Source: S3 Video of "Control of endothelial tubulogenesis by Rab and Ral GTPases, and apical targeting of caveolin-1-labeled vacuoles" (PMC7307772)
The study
The authors grow human umbilical vein endothelial cells (HUVEC) as single cells suspended in 3D collagen type I gels, where they form lumens and tubes, and test the part played by small GTPases and caveolin-1 using siRNA, inhibitors and fluorescent fusion proteins.

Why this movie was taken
It is one of five real-time movies that pair a green and a red fusion protein in living cells. Here the cells carry adenoviruses for sfGFP-caveolin-1 (green) and, by the caption title, mCherry-Cdc42 (red). The caption body says mCherry-Rab11A instead, probably copied from another movie, so the red marker is not fully certain. No siRNA or inhibitor is mentioned. Single merged panel. Large arrows mark cells to watch; small arrows mark what the authors call the developing apical membrane surface, the side facing the lumen. The caption mentions 24 h in collagen; playback is 8 frames/s. Frame interval, exact start and end times and scale are not given.

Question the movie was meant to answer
Where in the cell are the green and red proteins as endothelial cells form lumens, and do their positions differ or change over time?

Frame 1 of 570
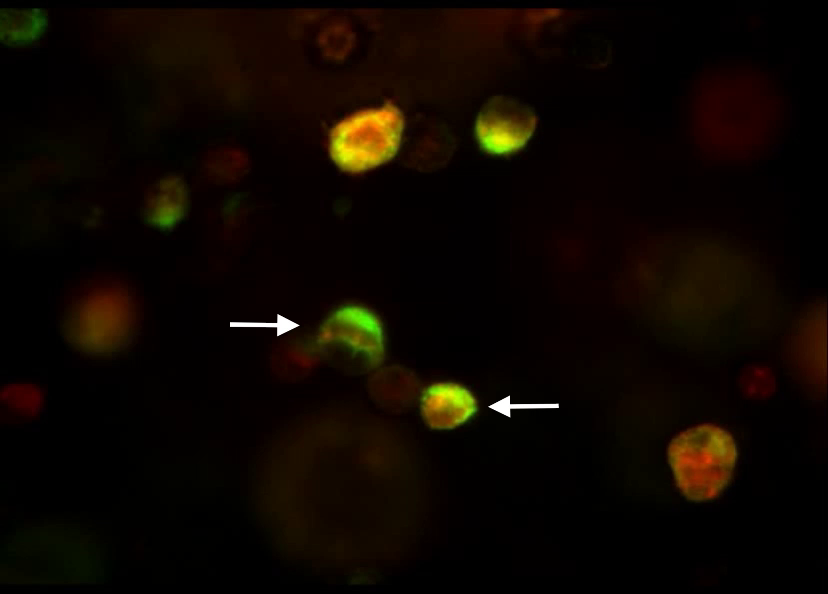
These are single human endothelial cells in collagen I, which must build a lumen from within. In this kind of culture, other work shows that cells take up fluid into pinocytic vacuoles, move them toward one side and fuse them into an apical membrane facing a growing fluid space (PMC4728208, PMC5598984), while the opposite membrane grips the matrix. Caveolin-1 marks caveolae and related vesicles. The partner is probably Cdc42, a GTPase governing polarity, actin and vacuole formation, although the caption also names Rab11A, a recycling-endosome GTPase. The movie asks whether the two proteins travel to the same membrane as lumens form.

At the start the cells are still mostly round and separate, with few protrusions, so invasion and tube assembly have barely begun. Some already look polarised: the left arrowed cell concentrates caveolin-1 in a cap on one side, with a partner-rich band beneath it, while its opposite side is a dim compartment with a thin caveolin-1-bearing edge and short internal walls, so it probably already holds early vacuoles. The right arrowed cell is compact, with caveolin-1 toward its rim and more overlap with the partner inside. Signal balance differs between cells, and a small cell near the lower right one carries the partner with almost no caveolin-1. This probably reflects unequal viral expression, so overlap alone does not show that the proteins share vesicles.

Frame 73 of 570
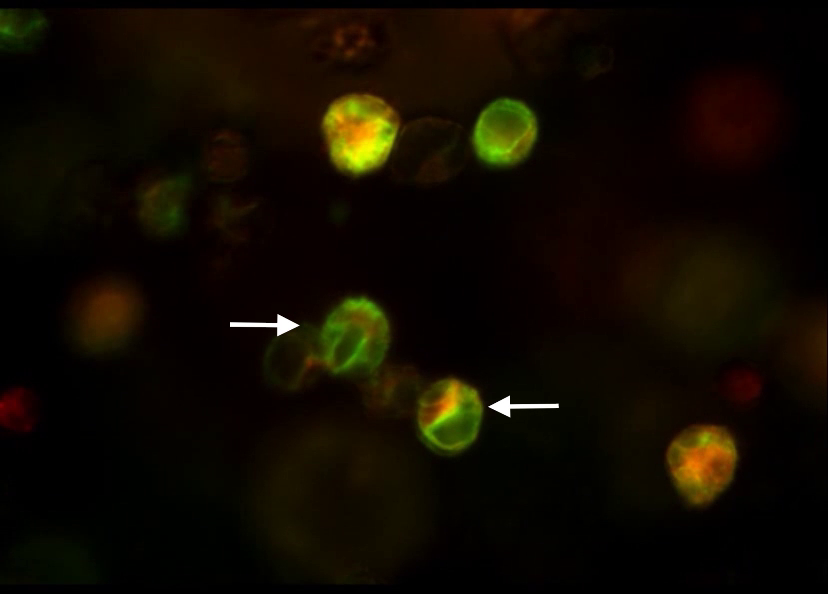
Several cells are now opening large internal compartments, most likely fluid-filled vacuoles or early lumens, and swelling as they do. The right arrowed cell does this fastest: still compact at first, it abruptly gains a dim, rounded compartment early in the interval, then keeps it while enlarging slowly. Its partner-rich cytoplasm is pushed into a cap on the opposite side, and caveolin-1 outlines the compartment, becoming strong along its border with the cap. Late in the interval a second dim pocket opens within that cap, so the bright border may be a partition between two vacuoles as well as a forming apical membrane. Vesicle fusion is not resolved here, and a large bleb could look similar to the first compartment.

The left arrowed cell loses much of its caveolin-1 cap as the protein appears along the rim and folded internal walls, which keep changing, as remodelling vacuoles would. The upper right cell likewise turns its cap into a caveolin-1 ring, and the faint cell between the two upper cells opens a compartment that presses its partner-bearing cytoplasm into a crescent. Caveolin-1 thus marks compartment edges more evenly, while the partner stays mainly in the cytoplasmic caps, overlapping near the borders.

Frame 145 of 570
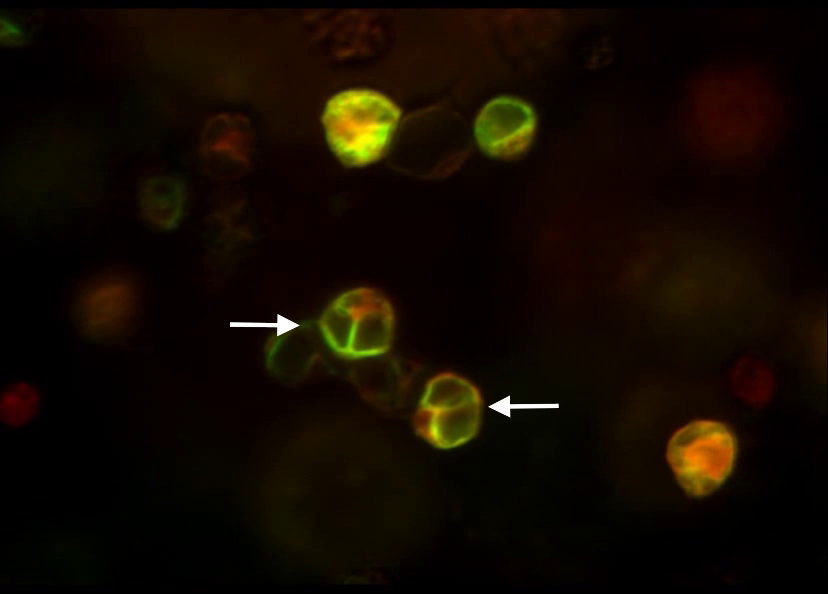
The arrowed cells now hold several large, tightly packed compartments, which fits vacuoles enlarging and pressing together before any merge into one lumen. In the right cell, the second compartment keeps enlarging within the former cytoplasmic cap. The thick, partner-rich band thins to a narrow wall, and most of the remaining partner signal is squeezed into a side pocket. The bright border is therefore at least partly a partition between two compartments.

In the left cell, the folded walls resolve into a nearly straight caveolin-1-rich septum between two main chambers, with partner-rich cytoplasm capping them. A straight wall suggests similar pressure on both sides, as in foam. Its brightness could reflect caveolin-1 recruitment, but two apposed membranes seen edge-on, or sharper focus, would also raise the signal. The septum persists, so these chambers have not visibly fused. The partner also contributes to the right cell's rim, so separation is incomplete.

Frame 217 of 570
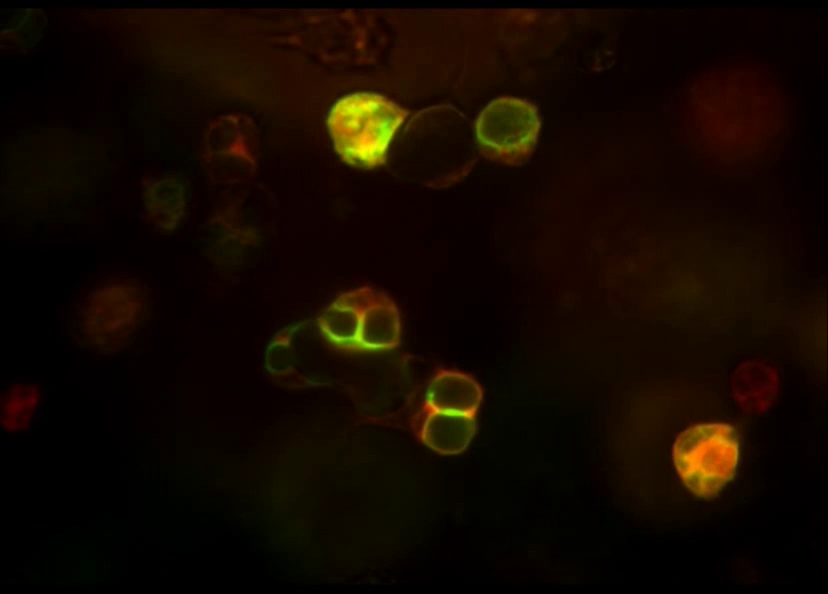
The right arrowed cell is balancing two pressurised compartments rather than merging them. Its oblique, faint partition first brightens in patches, then becomes a straight, strongly caveolin-1-rich wall between chambers of similar size, and the cell finally narrows at that level. This fits two vacuoles rounding up against each other. The wall may be gaining caveolin-1, but turning edge-on would also brighten it. The partner becomes clearer along the outer rim and stays in the side pocket, so the two proteins now favour different surfaces, though they still overlap.

The left cell keeps its septum, and its chambers round up. Its strongest caveolin-1 edge faces a large dim space that expands between it and its faint neighbours, whose formerly separate outlines become one continuous space. The rounded compartment at the far end of the faint neighbours meanwhile shrinks steadily, losing roughly half its area, so it may be giving up fluid to the space. The space may be compartments joining into a shared lumen, making this edge a candidate apical surface, but a faint neighbour's huge vacuole or shifting focus remains possible.

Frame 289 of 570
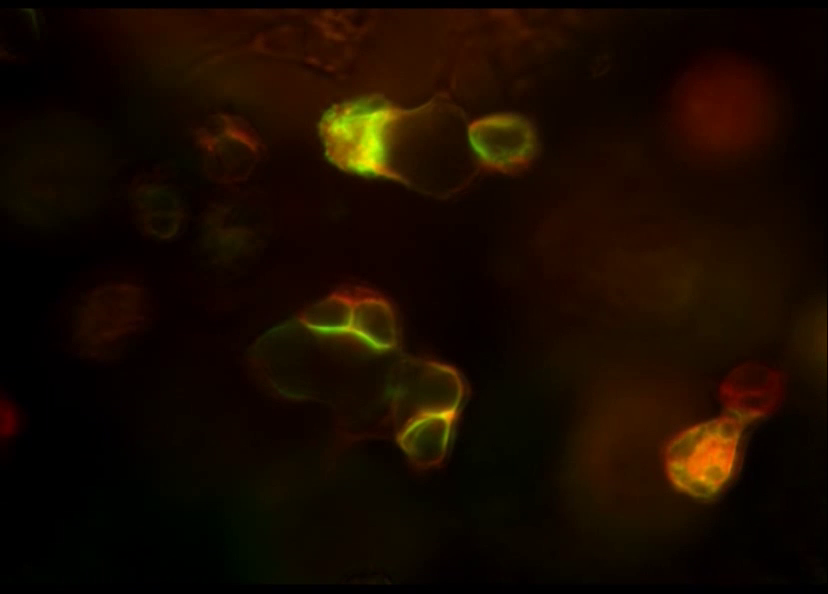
The endothelial cells are pressing and enlarging their fluid spaces against each other, with caveolin-1 gathering on the membranes that face them. The left arrowed cell flattens against the large dim space. Its two chambers become wedges, caveolin-1 forms a continuous bright sheet along the space, and the partner stays in the thinning outer cap. This strengthens the case for that edge as apical membrane, although membranes stacked edge-on also brighten it. The small rounded compartment in the faint neighbour keeps shrinking until it disappears as the space expands, a gradual loss that fits fluid transfer or closure better than one sudden fusion.

The right arrowed cell first narrows. Late and quickly, its upper chamber loses its distinct inner wall and widens across the narrow dim gap beside it. It may have opened into a small compartment there, though a tilted wall could look similar. A separate caveolin-1-bearing wall still stands between it and the large space, so these two remain divided. The septum survives.

Above, the bright cell spreads onto the large compartment beside it, with caveolin-1 banded at the interface, and the compartment's corners become drawn out, suggesting tension between joined cells. The lower right cell sends a process to the small, caveolin-1-poor cell nearby and joins it by a neck, probably an early step in multicellular tube assembly.

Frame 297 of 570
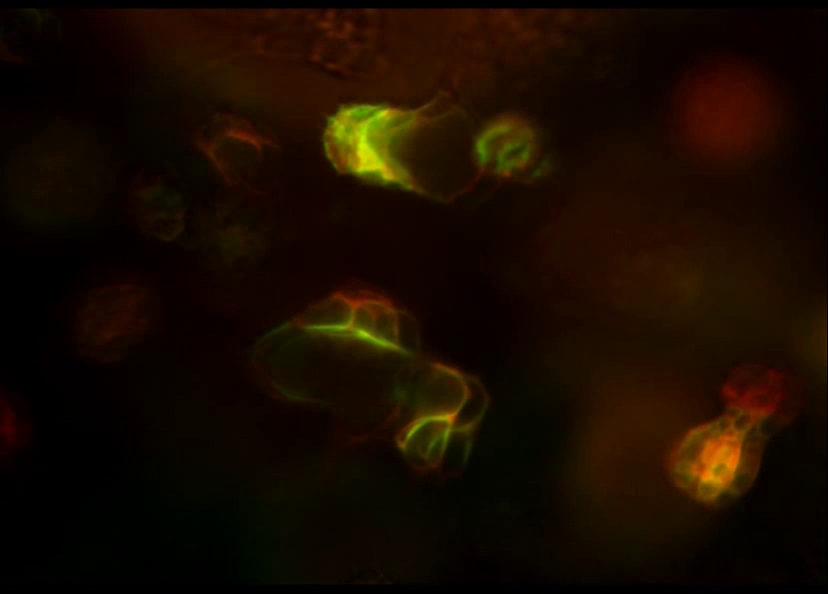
The lumen-forming group is holding its architecture: the left cell's caveolin-1-rich sheet still borders the large shared space, both arrowed cells keep their septa, and the partner stays in the outer cap. The intact walls fit slow remodelling, with no clear new fusion.

The extra thin-walled chambers that seem to bud from the arrowed cells at the end are probably not new vacuoles or blebs. Separate cells gain a second outline almost simultaneously, on the same side and by a similar distance, as expected if two displaced images are blended. The apparent caveolin-1 spread along the upper compartment and the small cell's new inner walls are therefore uncertain too.

Before the doubling becomes strong, the lower right cell shows several small, dim vacuoles more distinctly along its edge and in the neck that joins it to its partner-rich neighbour. Caveolin-1 outlines many of them, while partner-rich cytoplasm occupies the core. This cell probably remains at an earlier, many-vacuole stage, although focus could contribute to the clearer walls.

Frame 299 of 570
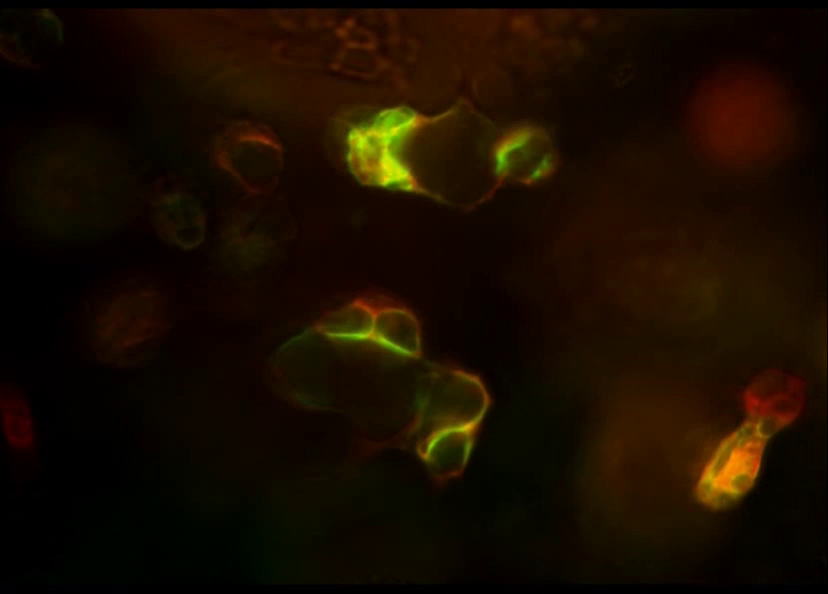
The endothelial group keeps its vacuole-and-lumen architecture, and the doubled walls resolve into single ones. This supports the earlier reading that the extra chambers were blended images, not budding. All cells, even blurred ones, are displaced together, so this is a field shift rather than migration. Time may have been skipped, so the differences cannot be read as rates.

The left arrowed cell still holds two chambers, now rounder. Their septum meets the caveolin-1-rich sheet in a Y-shaped junction, as expected where pressurised compartments press together, and the partner stays in the outer cap. The right cell keeps a rounded lower chamber behind its caveolin-1-rich septum, while both proteins line its upper rim.

Above, the small cell shows strong caveolin-1 toward the large compartment, as its larger neighbour does, perhaps because both face a shared lumen. The lower right cell is drawn out toward its partner-rich neighbour and looks slimmer, with fewer distinct vacuoles; stretching along the neck, fusion or a different focal plane could explain this.

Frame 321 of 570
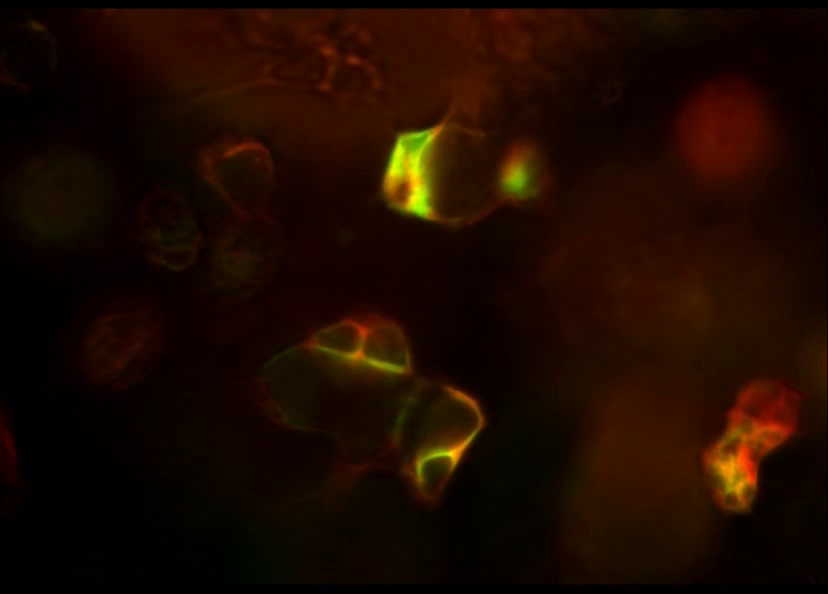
The upper bright cell is pulling itself compactly against the large compartment beside it, while the arrowed group largely holds its architecture. The upper cell's rear repeatedly extends and withdraws, then retracts, leaving a short, angular body with caveolin-1 banded along the compartment. It moves against the small field shift, so this is real remodelling, probably actomyosin contraction. The compartment narrows as the cell closes on it, but its small neighbour blurs, so changing depth may contribute.

In the right arrowed cell, the caveolin-1 wall between the upper chamber and the large space straightens and sharpens, so the two cavities remain divided. The lower chamber becomes smaller and more angular behind its bright septum. The left cell keeps its Y-junction and outer partner-rich cap.

The lower right cell and its partner-rich neighbour draw together as the neck between them shortens and thickens, probably pulling two cells into one cord. The lower right cell again shows many caveolin-1-edged vacuoles, so its earlier scarcity of vacuoles probably did not reflect lasting fusion; new vacuole formation or altered focus could explain their return.

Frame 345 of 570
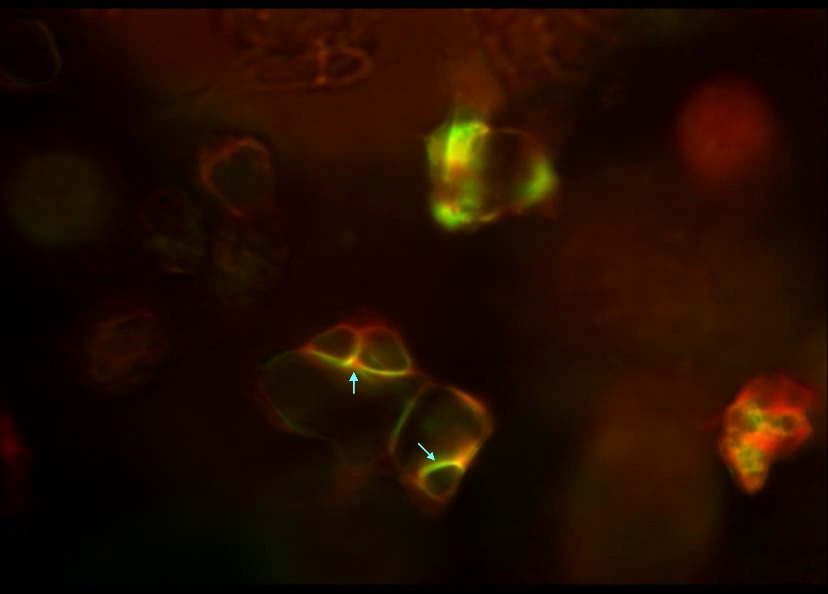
The vacuole-bearing cells are rounding their chambers against the lumen space rather than merging them. In the left cell the caveolin-1-rich sheet, straight before, bows gently outward on either side of the septum, leaving a cusp at the Y-junction where the partner overlaps strongly. That fits chamber pressure pushing the sheet while the septum pulls it back.

The right cell's upper chamber widens behind an unbroken caveolin-1 wall, which still divides it from the large space. The lower chamber shrinks and its caveolin-1 cap domes upward. The authors' small arrows mark this cap and the left sheet as developing apical membrane, so the right septum may be both partition and apical surface, with the upper chamber as its lumen.

The upper cell advances toward its neighbour, narrowing the compartment between them; caveolin-1 becomes patchier in the cell while the neighbour forms a crescent. The lower right cell and its partner-rich neighbour lose the neck between them and pack into one compact pair, with larger-looking vacuoles, perhaps by fusion, though changing focus remains possible.

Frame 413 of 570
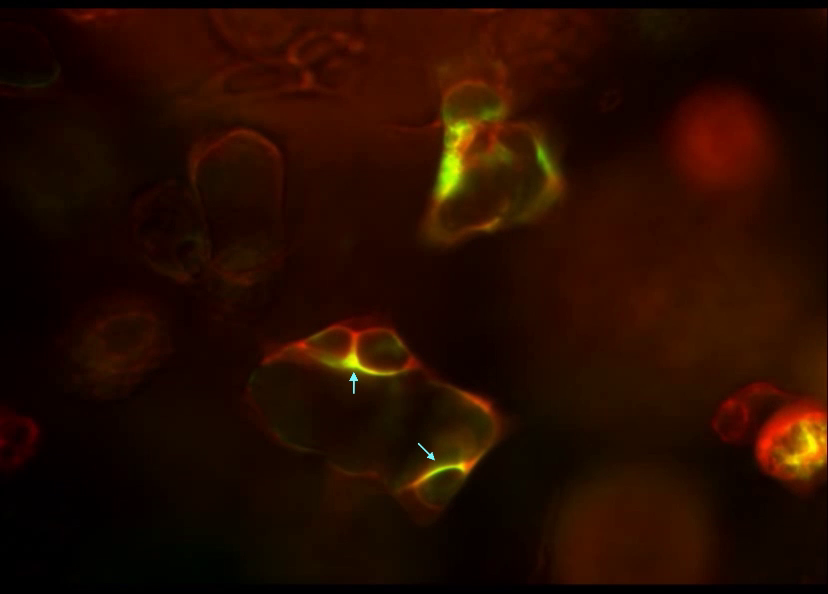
The two arrowed cells now appear to share one lumen. The caveolin-1-lined wall between the right cell's upper chamber and the large space persists until about frame 390. Its sharp line then shortens quickly toward the lumen floor, with a bright tip running down to the base, and is gone by about frame 406, leaving one continuous outline. A receding tip beside walls that stay sharp fits opening and retraction of the wall better than simple defocus, although a blurred band remains where it stood, so part of the partition may survive above or below this plane.

The arrowed caveolin-1-rich membranes now face each other across this lumen, supporting their apical identity. In the left cell, caveolin-1 gathers at the septum's base and along the sheet, while the septum and outer cap become partner-rich. Both smaller chambers remain closed off.

The upper cell opens a broad internal chamber and later a rounded rear one, confining caveolin-1 mainly to side walls. The lower right pair rounds up, then moves away, its caveolin-1 concentrated in a vesicle-rich core. From about frame 375 a thin-walled, partner-bearing chamber with little caveolin-1 emerges beside it. That marker balance suggests it is the partner-rich neighbour, now vacuolated, rather than a bleb of the lower right cell.

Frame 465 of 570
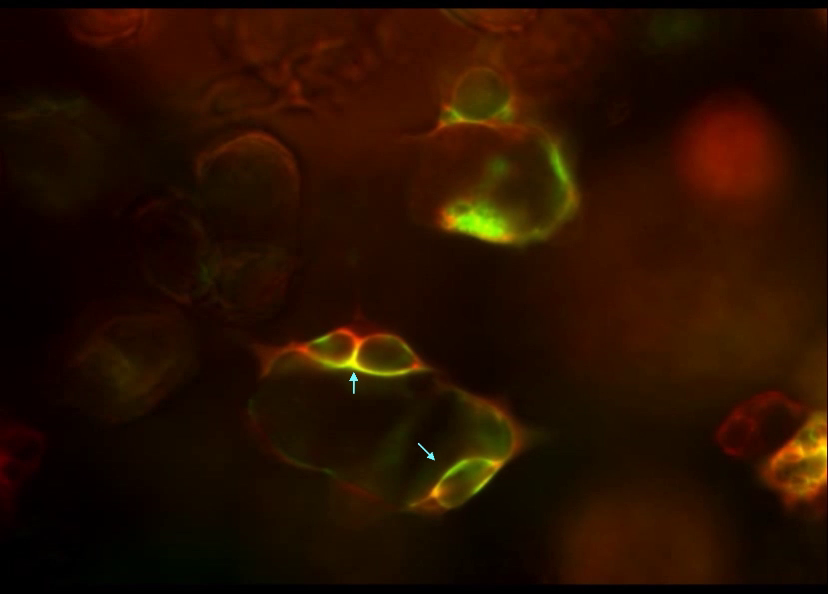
The upper cell is moving its vesicle-rich cytoplasm around an expanding compartment. Its caveolin-1 mass slides down one side wall, rounds the corner and settles along the far wall as a patch studded with small dark vacuoles. The wall it leaves thins to a partner-bearing line, then bulges outward abruptly as the compartment rounds up. The mass probably moves as a cell body, so this is more than caveolin-1 switching membranes; pressure may stretch the vacated wall, although cell rotation could contribute.

The right arrowed cell's lower chamber enlarges, then lengthens into an ellipse pressed along the lumen wall. Caveolin-1 now lines more of it, while the partner overlaps strongly at its ends. The large lumen keeps one outline, supporting its earlier opening, though a faint blurred band across it leaves an out-of-plane partition possible. The left cell's septum persists.

The far-right cell's caveolin-1-rich core resolves into several vacuoles, and the caveolin-1-poor chamber beside it shows internal walls, as expected if it is a neighbouring cell filling with vacuoles of its own.

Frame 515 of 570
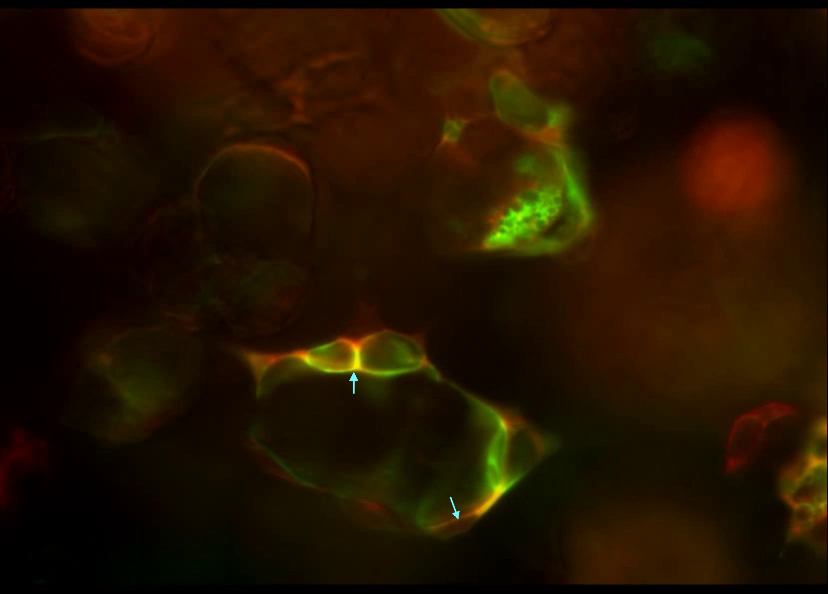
The right arrowed cell is flattening into lumen wall. Its elliptical lower chamber narrows steadily to a slit and shifts up the side of the lumen, leaving a steep caveolin-1-rich sheet there while a dim, triangular pocket opens behind it. The lumen now reaches into the corner the chamber occupied. Pressure from the lumen, or loss or transfer of vacuole fluid, could explain this; no rupture is visible, and cell rotation may contribute. The returning arrow marks a thinner, partner-bearing stretch of wall, so the presumed apical surface is not uniformly caveolin-1-rich. The blurred band across the lumen fades in the middle but stays visible near the floor, which favours one main cavity with a possible remnant of the partition.

The left cell keeps both chambers, with the two proteins overlapping strongly at the septum, so separation there remains incomplete.

In the upper cell, caveolin-1 forms a mesh around many small dark vacuoles as its mass slides along the far wall and lifts toward the opposite side wall, where a caveolin-1 band already lies. Its settling was therefore temporary, and it continues round the compartment instead of returning. The rounded rear chamber deforms late and quickly into a slanted lobe, probably through contraction or altered anchorage.

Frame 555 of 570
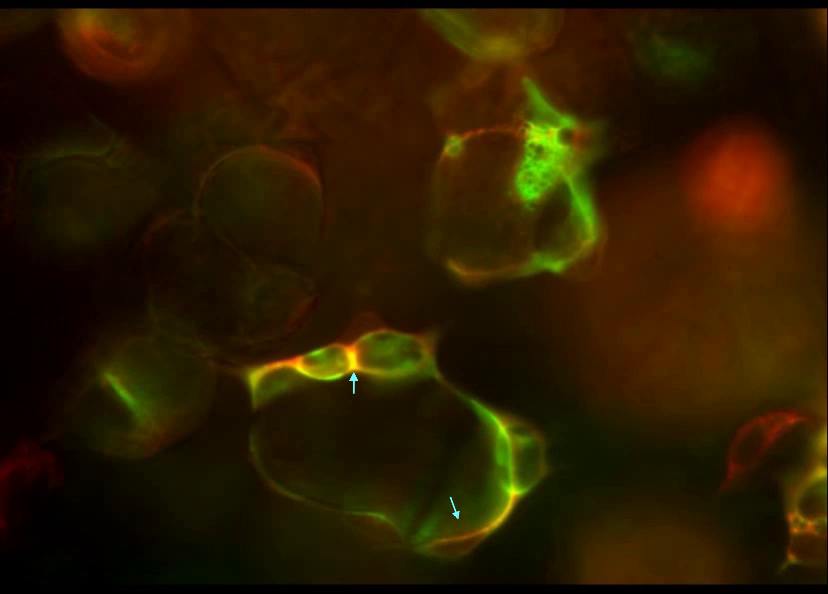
The upper cell keeps redistributing its cytoplasm around fluid compartments. Its caveolin-1 mesh of small vacuoles peels off the far wall, travels quickly along the side wall opposite the one it first occupied, then settles beneath the rear lobe. The vacated far wall thins to a partner-bearing line, while a dark pocket opens between the mesh and the side wall, with a faint partition separating it from the main chamber. The rear lobe is drawn into a spike, probably by contraction. The mesh stays together, so the cell body is probably moving, with no sign of vesicles delivering caveolin-1 to the wall.

In the right arrowed cell, the slit-like chamber becomes hard to distinguish from the caveolin-1-rich lumen wall, while the pocket behind it rounds up and the cell's pointed outer tip withdraws. Fluid may have shifted between them, but rotation could look similar. The shared lumen persists, as does the left cell's septum, where both proteins still overlap.

A faint neighbour gradually reveals a straight caveolin-1 septum, possibly through a change of focus.

